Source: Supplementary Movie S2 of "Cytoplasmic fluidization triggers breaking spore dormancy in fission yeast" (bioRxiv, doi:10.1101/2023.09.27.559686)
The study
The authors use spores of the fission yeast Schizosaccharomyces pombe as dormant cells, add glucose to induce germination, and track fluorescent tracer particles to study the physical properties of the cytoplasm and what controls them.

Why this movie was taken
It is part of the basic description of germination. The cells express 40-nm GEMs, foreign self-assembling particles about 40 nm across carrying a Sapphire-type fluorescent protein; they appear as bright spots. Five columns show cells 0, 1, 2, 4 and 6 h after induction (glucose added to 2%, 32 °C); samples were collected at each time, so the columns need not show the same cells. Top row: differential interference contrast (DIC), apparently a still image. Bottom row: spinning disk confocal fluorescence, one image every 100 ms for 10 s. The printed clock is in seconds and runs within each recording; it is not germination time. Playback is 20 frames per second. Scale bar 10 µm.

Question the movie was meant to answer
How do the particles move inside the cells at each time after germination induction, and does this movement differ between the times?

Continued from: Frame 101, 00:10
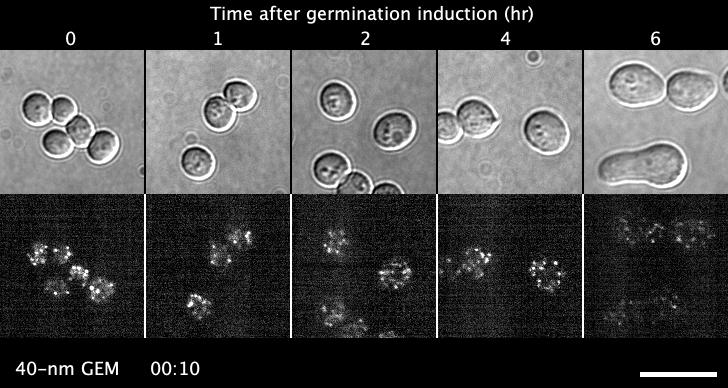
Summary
Dormant fission yeast spores hold 40-nm GEMs almost in place, and germinating cells let them wander. At 0 h a bright spot typically keeps its place for 3 to 6 s, and about two thirds can be followed from clock 00:00 to 00:10. The hold is not absolute: one lower spore loses two spots, gains another, and ends with a different pattern. At 1 h, in cells still compact and rounded, spots keep their place for about 0.5 to 0.7 s and particles form a ring round the probable nucleus. At 2 h that falls to 0.2 to 0.4 s; groupings form and disperse, and particles surround a persistent dark region (clear at 00:07). At 4 h, very slow bright spots coexist with faster ones. At 6 h, when one cell has a germ tube, faint spots can rarely be matched for long. The motion looks undirected, as expected of diffusion, with exchange in depth. In other work, glucose signalling through cAMP and protein kinase A starts trehalose breakdown before swelling [PMC12109108]; whether that, water uptake or metabolic stirring frees these GEMs is not shown.

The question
The movie clearly shows that movement differs between dormant and germinating cells: compare the 0 h spores at 00:00, 00:03, 00:06 and 00:10 with the 2 h cells. The spread of the spot pattern with time gives rough mobilities of below 0.01 µm² per second at 0 h, about 0.05 at 1 h, 0.1 to 0.3 at 2 h, 0.05 to 0.09 at 4 h and about 0.1 to 0.3 at 6 h. The study's companion recording gives the same low value for spores and 0.1 to 0.25 for vegetative cells; published tracking in growing cells gives about 0.3 [PMC10027447]. So the largest relative change comes in the first hour, before visible outgrowth, and some 2 h cells already resemble vegetative ones. The 4 h cells here are not faster than the 2 h cells, but with two to four cells per time, probably different ones, and particle mobility known to vary widely within and between growing cells, this cannot rank the later stages. Pattern matching cannot prove random diffusion or identify its cause.

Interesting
First, GEMs surround a dark region about 1.6 µm wide in a 2 h cell. The still DIC image shows a rounded body that only partly overlaps it, its centre lying nearly a micrometre away, so that body cannot account for the whole gap. A nucleus with a neighbouring vacuole would fit. I am fairly confident of exclusion, not identity. Nuclear-envelope and vacuole markers would tell.

Second, in one 4 h cell a bright peripheral spot stays within about 0.2 µm for the last three and a half seconds while others rearrange around a nearly empty interior. It could be a cluster or a GEM caged between organelle and cell edge; I am confident that it is slow, not why. Single-particle tracking, with brightness and distance to organelles measured, would separate these.

Third, individual spots at 6 h are dim. Growth dilutes particle number but should not dim an assembled particle. Motion smear, greater depth, or fewer mature fluorophores per particle could, and overlapping particles may brighten spore spots. Confidence is low. Shorter exposures, and GEM brightness in fixed cells at each stage, would test this.

